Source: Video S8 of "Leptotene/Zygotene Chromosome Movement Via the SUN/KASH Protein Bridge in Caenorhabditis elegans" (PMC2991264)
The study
The authors film SUN-1::GFP in germline nuclei of live adult hermaphrodite worms in early meiotic prophase (the transition zone, corresponding to leptotene/zygotene). They track its aggregates by hand in wild type and in meiotic mutants. SUN-1 is an inner nuclear envelope protein; its aggregates are taken to mark where chromosome ends attach to the envelope.

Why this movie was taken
It is one of the synaptonemal complex mutants. The worms carry syp-3(me42), an allele of a gene for a central region component of that complex. The only marker is SUN-1::GFP, shown in grey; chromatin is not labelled. The caption mentions three insets, enlarged views of three independent nuclei; the frames show three panels side by side. Worms were mounted in levamisole at room temperature. Frames are maximum projections of sections 1 µm apart, acquired every 5 s for 15 min; whether this 90-frame file keeps every time point is not stated, and no clock is printed. Scale bar 2 µm.

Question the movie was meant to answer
How do SUN-1 aggregates behave over time in this mutant, in number, position, movement and contacts with one another?

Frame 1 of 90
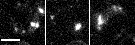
In these early meiotic nuclei, SUN-1 is gathered into a few unequal aggregates on the inner nuclear envelope, as expected if several chromosome ends share a patch. From other work, SUN-1 binds ZYG-12 in the outer membrane, which engages dynein (PMC9908027). This bridge lets cytoplasmic microtubule motors move the chromosomes' pairing-centre ends along the envelope, so homologues can meet and be tested. Normally the synaptonemal complex then zips matched partners together. In syp-3(me42), SYP-1 loads along unsynapsed chromosomes and no stretches of normal complex form; pairing that does not depend on synapsis is also severely reduced, whereas syp null mutants still pair at the pairing centres (PMC2408554). The experiment asks whether the ends keep moving, meeting and parting without synapsis.

The first nucleus has two bright aggregates touching and a few faint ones around its rim; a third bright body lies farther out and probably belongs to a neighbour. The second has one large, compact aggregate and a small dim one. The third has an elongated patch with a weaker body at its tip, plus a dimmer, diffuse group farther along the envelope. C. elegans has twelve chromosomes, so the larger patches probably hold several ends, though weak aggregates may go undetected. In projection, apparent contact could also be overlap at different depths, and one frame cannot show motion.

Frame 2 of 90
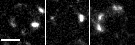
The chromosome attachments are moving without a synaptonemal complex, and individual patches behave independently. In the second nucleus the large SUN-1 aggregate travels about 1 µm while its dim companion barely shifts, so the nucleus as a whole has not simply drifted. If frames are 5 to 10 s apart, that is roughly 0.1 to 0.2 µm/s, probably dynein pulling through the SUN-1/ZYG-12 bridge. The patch stays compact and lengthens slightly, so any ends it holds seem to travel together.

In the third nucleus the elongated patch gives way to two separate bodies. The one at the former tip is now much brighter, so some ends probably slid from the patch into it, though a change of depth could contribute. In the first nucleus the touching pair now reads as one compact patch, either a closer association or overlap in projection, while its bright neighbour hardly moves. Contacts can therefore loosen and tighten within one interval.

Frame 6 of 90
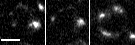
Chromosome attachments keep redistributing along the envelope, and the patches change composition as well as position. In the third nucleus the two neighbouring aggregates part, from about 1 to nearly 2 µm: the lower one slides around the rim over several frames, stretching into a thinner, dimmer streak, while the upper stays compact. Probably the ends in the lower patch are being pulled unequally, so they string out. The bright body that appears beyond this nucleus's rim probably belongs to a neighbour.

In the first nucleus a small SUN-1 body sits nearly still, then vanishes as a lobe of similar size appears on the large patch about 1 µm away. A fast run ending in contact fits best, though the lobe could instead be emerging from the patch. The second nucleus's large aggregate first lengthens, then becomes shorter, dimmer and ragged; its ends may be loosening, or it may have changed depth. Its dim companion again barely moves. Ends without synapsis can evidently still separate, and probably still meet.

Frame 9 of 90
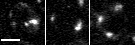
Contact between attachments is reversible in these nuclei, and a strung-out patch can gather itself again. In the first nucleus the small SUN-1 lobe detaches from the large patch and slides about 0.5 µm away over two frames, then stalls as the patch stretches toward it and the gap narrows. This weakens the earlier reading of a lasting arrival: the lobe either touched only briefly or was leaving. The ends here are probably pulled by competing motors, or tethered by chromatin that this marker cannot show.

In the third nucleus the lower streak shortens stepwise into one compact, brighter body, so unequal pulling there did not split it. The second nucleus's ragged patch condenses, then bends into a bright leading end with a dimmer tail, while its small companion stays put.

The bright body outside the first nucleus's faint envelope arc slides away and nearly out of view. Another bright body appears above the second nucleus, beyond the reach of its aggregates, and is probably also a neighbour's.

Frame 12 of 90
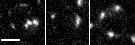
Attachments are changing partners: in the first nucleus the large SUN-1 patch divides while part of it makes contact with the small lobe. The patch first lengthens, then a notch forms in it. Its near half joins the almost stationary lobe, leaving the far half as a separate body about 0.6 µm away. Probably some ends were pulled off one group onto another, with no synaptonemal complex to hold them to either. Overlap at different depths could still mimic the join, and this marker cannot tell whether homologues are involved.

In the third nucleus the upper of the two parted aggregates slides about 0.5 µm along the rim, away from the lower one and toward the once diffuse group, which has gathered into a compact spot. They remain about 1.7 µm apart, so this is an approach without contact. The second nucleus's bent patch condenses within one frame, then strings out again and dims, while its small companion hardly moves.

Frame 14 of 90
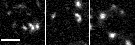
Attachments keep trading partners, and the exchange in the first nucleus partly reverses. The joined SUN-1 bodies first form a continuous arch, with the far body about 0.8 µm away. One frame later the arch breaks: the lobe is left behind, while the middle portion elongates and shifts back toward the far body, narrowing that gap to roughly 0.5 µm. The contact was therefore brief, probably because opposing pulls outlasted whatever linked the ends, although overlap in projection still cannot be excluded.

In the third nucleus, the spot that had gathered at the far rim becomes double and dimmer, then gives way to two faint bodies about 1 µm apart, so its ends probably separated in opposite directions. The approaching aggregate and the lower one stay nearly still, showing that the nucleus did not simply shift.

The second nucleus's strung-out patch condenses as it moves about 0.6 µm, then uncoils into a hook: one end holds while the other extends back. Its companion again hardly moves.

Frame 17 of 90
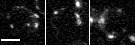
Attachments here can meet and part again within a few frames. In the first nucleus the middle portion closes the remaining gap and merges with the far SUN-1 body into one large, bright patch. A frame later this has become two compact bodies about 1 µm apart, one of them farther along the faint envelope rim, and both then nearly pause. Motors probably pulled ends in opposite directions without a synaptonemal complex to hold them. Overlap could mimic the merger, and which ends went where cannot be told. The abandoned lobe, dimmer now, shifts about 0.5 µm per frame twice, then slows.

The second nucleus's hook straightens, compacts into a bright rod, then strings out again without dividing. Its companion, steady until now, moves about 0.4 µm and condenses, so it is not permanently anchored.

In the third nucleus the upper aggregate reverses, sliding about 0.5 µm back along the rim as it dims and spreads. Its ends may be dispersing, or it may have changed depth; the lower one stays put but flattens.

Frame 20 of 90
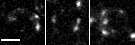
Attachment groups are dividing, and others are closing in on each other. In the third nucleus the upper SUN-1 aggregate, spread out earlier, stretches along the rim, then condenses into a compact body that separates from a dimmer streak; they end about 1 µm apart. This favours the dispersal reading over a simple change of depth: its ends had probably loosened, then were pulled apart. Meanwhile the lower aggregate slides toward them in two steps of roughly 0.4 to 0.5 µm with a pause between, narrowing the gap from about 1.9 to 1.0 µm without contact.

In the second nucleus the large patch shifts more than half a micrometre and thins at a waist, fills in, then narrows again, so a link seems to resist division. Its companion moves mainly one frame later, about 0.8 µm overall, so nuclear drift alone cannot explain both movements.

The first nucleus's bright pair stays about 1 µm apart, while its two smaller bodies fade, one into a diffuse patch, probably through dispersal or a depth change.

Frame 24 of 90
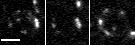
Attachment groups are fusing and regrouping, and most of the third nucleus's change falls within two frames. Its lower SUN-1 aggregate extends up the rim as the middle one dims and lengthens. One frame later a bright, compact body sits on the rim, about level with where the middle one was, with a thin arc trailing to where the lower aggregate was. Ends from both groups probably gathered there, leaving others strung out behind, but their exact origins are unclear. A neighbour's body just beyond this rim fades in the same frame, so overlap with it cannot be excluded. The new body then nearly stops, while the arc's link to it fades.

In the first nucleus, the upper of the pair stretches toward its partner, and their 1 µm gap closes into one rod, though overlap could mimic joining. Its diffuse patch resolves into two small bodies that then stay put, so that SUN-1 signal had spread rather than been lost.

The second nucleus's waisted patch condenses at once, then lengthens again in a different orientation without dividing, which supports a persistent link. Its companion slides steadily, about 0.5 µm over four frames, along its own side of the envelope.

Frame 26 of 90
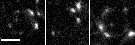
The link holding the second nucleus's large patch together finally gives way, so it was less persistent than I suggested. Within one frame the SUN-1 patch is replaced by two compact bodies about 1.2 µm apart with no visible bridge. The two together carry nearly as much signal as the patch did, while the bright body just outside the rim is unchanged. The patch therefore most likely divided, its upper part moving about 1 µm, probably pulled by dynein. Both then nearly pause while the companion, still until then, shifts about 0.8 µm, again showing independent movement.

In the first nucleus the rod separates into two. The lower body holds while the upper slides along the envelope, slowly and then by about 0.7 µm, stretching as it goes, so that joining was also temporary.

The third nucleus does the opposite: its trailing arc gathers into a compact spot, and the brighter body spreads, then slides toward it, narrowing their spacing from about 1.3 to 1 µm without clear fusion.

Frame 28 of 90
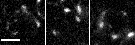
Attachment groups that had just parted or drawn together are now being pulled farther apart, in all three nuclei. In the third, the lower SUN-1 aggregate stretches along the rim into a dim arc, then gathers at the arc's leading end, about 0.8 µm from its start. Its neighbour hardly moves, so their gap grows from about 1 to 1.8 µm, and the earlier approach ended without lasting union. Probably a few ends are pulled ahead and the rest catch up. The fainter upper spot condenses, then strings out toward that neighbour.

In the first nucleus, the pair separates from about 1.4 to 2.3 µm, mainly because the upper body slides away and loosens. Faint SUN-1 signal tapers between them, perhaps stragglers or simply the envelope rim.

In the second, the upper body pauses, then moves about 0.7 µm away from the lower along the rim. The bright body outside this rim, probably a neighbour's, lengthens toward the lower one without contact, while the dim companion barely moves.

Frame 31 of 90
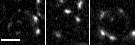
The same attachment groups approach each other again after parting, so separation is no more final than contact. In the third nucleus the middle SUN-1 aggregate holds still for a frame, then in the next interval has moved about 0.9 µm down the rim as one compact body. Little signal stays at its old position, and the dimmer spot above was already there, so its ends probably travelled together. The gap to the lowest aggregate shrinks from about 1.7 to 1 µm, then holds, with a faint bridge between them.

In the second nucleus the bright body outside the rim, probably a neighbour's, runs about 0.7 µm to touch or nearly touch the stationary lower body in projection, then stretches and retreats to about 1.5 µm away; this is probably no contact between groups of one nucleus. The dim companion reverses direction and spreads.

In the first nucleus the loosened upper patch fades as the lower body moves toward it and is replaced by two bodies, then about 1.1 µm apart and soon 1.4. The lower group may have divided, or the upper's ends may have run back and condensed; projection cannot decide.

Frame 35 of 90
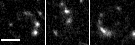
Attachment groups are converging in all three nuclei, and some leave SUN-1 signal strung out behind them. In the third, the middle and lowest aggregates first part to about 1.5 µm. The lowest then dims, spreads and shifts back, so that two frames later they form one patch with a compact head and diffuse tail. The upper spot meanwhile thins into a beaded chain reaching the patch along the rim, probably ends pulled apart one by one.

In the first nucleus the upper body slides along the rim toward its partner, slowly at first, closing the gap from about 1.6 to 0.9 µm. Its tail lengthens into a faint arc, then breaks off as a diffuse patch, as though some ends did not follow.

In the second nucleus one bright body holds while another, nearly still at first, moves about 0.5 and then 0.4 µm toward it, dimming and fraying. They remain 1 µm apart. Its ends are probably being pulled unequally, though a depth change could add to the dimming.

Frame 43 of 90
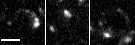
Attachment groups are coming into contact in the first two nuclei and condensing in the third, with slow drifts broken by single-step runs. In the first nucleus, the upper SUN-1 body springs back about 0.6 µm along the rim, then returns. A faint bridge joins the two around the rim before they close to about 0.5 µm as one two-lobed patch. Probably opposing pulls gave way to a shared direction. The diffuse patch I described as broken off is again continuous with this group as a faint arc, so some ends may merely have trailed, though the arc could be the envelope itself.

In the second nucleus, the frayed body jumps about 0.6 µm to within 0.7 µm of its partner and hovers there. It swings round and out to about 0.8 µm, then returns and merges, or overlaps in projection. The companion brightens and creeps about 0.6 µm along its own side of the envelope, without joining the pair.

In the third, the patch's diffuse tail gathers into one compact body that slides about 0.8 µm onward in two frames, then slips back about 0.3 µm and holds. The beaded chain shrinks to one dim spot 1.4 µm behind, so some ends probably lost their link.

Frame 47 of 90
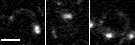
The smallest attachment group proves divisible too. In the second nucleus, the SUN-1 companion gives way within one frame to two dimmer bodies about 0.9 µm apart. They hold for two more frames, then close to roughly 0.5 µm. It therefore probably held at least two separately attached ends, pulled apart and then drawn back. The large patch above it parts into two bodies about 0.6 µm apart, still bridged, and merges again one frame later, so its recent union is holding only loosely.

In the first nucleus, the two-lobed patch slides about 0.6 µm along the rim. It stretches, compacts into one body, extends a dim leading tip, then shows two similar lobes again. These ends stay together while travelling, although projection may hide their separation.

In the third nucleus, the bright patch backs up about 0.3 µm, then reverses by about 0.5 µm, suggesting a change in the balance of pulls. The dim spot behind it strings out into a faint arc, then two weak spots, so it too probably held several ends.

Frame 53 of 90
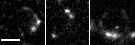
Attachment groups that travelled together are being pulled apart in all three nuclei, and the smallest group is gathering again. In the first nucleus, the two-lobed SUN-1 patch compacts, then within one frame splits into bodies about 1.1 µm apart. After a one-frame hold they draw back more slowly to about 0.9 µm, with faint signal between them, as if stretched chromatin or trailing ends still linked them. A dim body crosses the nuclear face toward the lower group and then drifts past it. It probably comes from the weak spot on the opposite rim rather than from the pair, though the link between frames is uncertain.

The third nucleus's patch holds still, then lengthens along the rim into two lobes about 0.6 µm apart, still bridged. A small spot lies off the rim in projection, either a faint neighbouring body after a fast run or ends just gathered there.

In the second nucleus the large patch stretches, rounds up, becomes beaded, then resolves into two bodies about 0.7 µm apart. Its divided companion fuses into a streak, then condenses into one brighter body, so its ends had not parted for good.

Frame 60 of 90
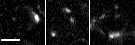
Ends that were drawing apart are reunited and carried off together in the first nucleus. Its upper SUN-1 body loosens into an arc that extends down the rim to the lower one. Both pack into a two-lobed patch, then a rod, which after a brief hold runs about 0.9 µm back up the rim over two frames. The rod bends, then condenses into one very bright body with a thin tail ahead of it. Probably one pull came to dominate, although overlap along the view could exaggerate the union.

The second nucleus does the opposite: its lower body dims, jumps until the gap reaches about 1.7 µm, then returns slowly to 1.1 µm. This fast separation and slow recoil again suggests a tether, perhaps chromatin. The companion stays nearly still.

In the third nucleus the two lobes draw closer, spring to about 1.1 µm apart within one frame, still bridged, then close again to 0.6 µm. The small off-rim spot fades and drifts away, so it probably moves separately from the patch.

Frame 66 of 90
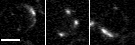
Attachments are again jumping apart fast and returning more slowly. In the second nucleus, the lower of the two parted SUN-1 bodies runs about 1.1 µm away from its partner in one frame, opening the gap to roughly 2.3 µm. In the next it runs about 0.8 µm sideways, so the gap closes by only 0.2 µm, then the pair draws together over three frames to about 1.4 µm apart. Dynein probably drove the two runs in different directions. The slow approach fits an elastic tether, perhaps chromatin, but the sideways run does not look like recoil, and an opposing motor would do as well. The companion creeps toward the pair, fastest at the end.

In the third nucleus one lobe jumps away, opening the gap to 1.1 µm with almost no bridge, then the two draw together into a rod along the rim, joined at least in projection. The bright body appearing beyond the rim is probably a neighbour's.

The first nucleus's union loosens: its bright body strings out both ways, then its core moves about 0.7 µm up the rim, leaving a faint arc, probably stragglers or envelope.

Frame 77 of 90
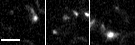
Attachment groups are condensing at their leading ends in two nuclei and meeting only briefly in the other. In the second, the upper SUN-1 body first runs to within 0.6 µm of its partner, then a frame later lies about 1.4 µm away, dim and spread. It approaches again and the two form one irregular patch, or overlap in projection. The patch soon shows two parts about 0.5 µm apart, and by the interval's end a compact body and a dim, diffuse one lie 1.2 µm apart, so no lasting link formed. The companion, mostly slow before, shuttles back and forth in runs of 0.4 to 1.2 µm, as though its motor pull switches direction. The bright body at the far edge probably belongs to a neighbour.

In the third nucleus, the rod becomes two bridged lobes about 0.7 to 0.8 µm apart, which draw together, then condense within two frames into one very bright body. A faint streak remains 1.2 µm behind, probably a few left-behind ends.

In the first nucleus, the faint arc gives way to a lobe, favouring stragglers over envelope alone. The main signal then shifts back down the rim and condenses there, trailing a faint tail.

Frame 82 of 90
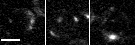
The first nucleus's condensed attachment group comes apart abruptly. Its SUN-1 body shifts about 0.4 µm up the rim and slips back two frames later, still compact. Over the next two frames it dims, extends down the rim and becomes a beaded chain nearly 2 µm long. Because signal spreads both ways as the core fades, its ends were probably pulled in opposite directions, though a change of depth could add to the dimming.

In the third nucleus, the bright body lengthens into two lobes about 0.5 µm apart, then recondenses within a frame and stays compact, so its ends resist a brief pull. The streak behind it fades; those ends may have joined, dispersed or changed depth.

In the second nucleus, the compact body jumps about 0.5 µm, then the diffuse one, briefly condensed, moves about 0.5 µm away, widening their gap from 1.2 to 1.7 µm. The companion stops shuttling and stretches into an arc about 1 µm long, suggesting that its reunited ends are again being pulled unequally.

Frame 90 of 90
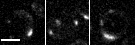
At the movie's end the attachment groups still pull apart and regroup. In the first nucleus, the beaded SUN-1 chain gathers by frame 84, within one frame, into one bright body at its lower end, then nearly stops. Ends pulled in opposite directions probably came under one dominant pull, though a depth change could add brightness.

The third nucleus's group, which seemed to resist pulling, stretches along the rim for about 1.2 µm and ends beaded. A small body appears on the rim beside it and slides about 0.6 µm away, thinning into a streak; some ends probably broke off the group.

In the second nucleus, the compact body travels about 0.7 µm, drifts partly back, then runs 0.8 µm within two frames and pauses, while the diffuse body barely moves. The companion's arc condenses again.

Across this film, SUN-1 aggregates move and exchange contacts without normal synapsis. In the second nucleus no union lasts, but in the first and third most signal has collected into one main group that stretches and splits briefly yet regathers; whether homologues met cannot be seen.

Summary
SUN-1 and ZYG-12 are known to bridge the nuclear envelope, letting cytoplasmic dynein move attached chromosome ends. In syp-3(me42) no normal synaptonemal complex forms (PMC2408554), yet the SUN-1 aggregates keep moving, touching, dividing and regrouping to the last frame. Because frame spacing is unstated, the times below assume 5 to 10 s per frame.

In the first minutes, the first nucleus's patch trades material with a small lobe, then merges and splits again (frames 12 to 17, about 1 to 3 min). The second nucleus's patch divides into two bodies at frame 25 (2 to 4 min). Groups converge in all three nuclei by frame 35 (3 to 6 min). In the third nucleus the joined group then stays together, apart from brief splits of up to 1.1 µm. In the first, a pair that parted at frame 49 (4 to 8 min) is reunited and travels together by frame 60 (5 to 10 min), strings into a chain at frame 82 (7 to 14 min) and condenses again by frame 84. The second nucleus keeps several groups that meet and part. Competing motor pulls probably drive these changes.

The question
The movie answers this partly. In number, bright SUN-1 patches fall from roughly three to one or two in the first and third nuclei, but stay at two to four in the second; faint ones remain and may be missed. Many lie or slide along the envelope rim (frames 28, 53, 90). They pause, drift, or run about 0.5 to 1 µm between frames, often independently of others in the same nucleus (frames 2, 25 to 26, 62 to 66). That fits the 40 to 160 nm/s reported for chromosome ends (PMC6823321). Contacts form and break repeatedly (frames 14 to 17, 24 to 26, 69 to 77), although in two nuclei most signal ends in one main group that regathers after each split. Projection can mimic contact, identities are uncertain across large jumps, and several bright bodies lie outside the rims and belong to neighbours.

Frequent fusion and splitting is also normal in wild type (PMC3649994), and in the study's movie of SUN-1::GFP rescuing sun-1(ok1282) the aggregates move, string out and regroup. In its SUN-1(G311V) movie they largely keep their places, so the motion here is not imaging noise. Three nuclei cannot show whether speed or fusion is altered by the mutation, or whether homologues met.

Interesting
First, separated bodies jump apart within a frame and return more slowly (frames 49 to 53, 56 to 60, 62 to 66). Chromatin may act as an elastic tether, but some returns begin only after a hold or a sideways run, and an opposing motor could do the same. Confidence is low. Imaging labelled chromatin with SUN-1 faster, and cutting between bodies with a laser, would test this.

Second, patches string out into arcs or beaded chains, then gather, often at one end (frames 28, 35, 82 to 84). Several ends may be pulled unequally and then follow the leader, or SUN-1 itself may redistribute. Arcs and chains also appear in the rescue movie, so they are not peculiar to this mutant. Labelling individual pairing-centre proteins in faster volumes would separate these explanations.

Third, the second nucleus's companion moves little at first, drifts, later divides and reunites (frames 44 to 53), then shuttles (frames 67 to 77). Motor engagement may switch locally. Confidence is low, from one example; imaging dynein or microtubules alongside SUN-1, with acute dynein loss, would test it.

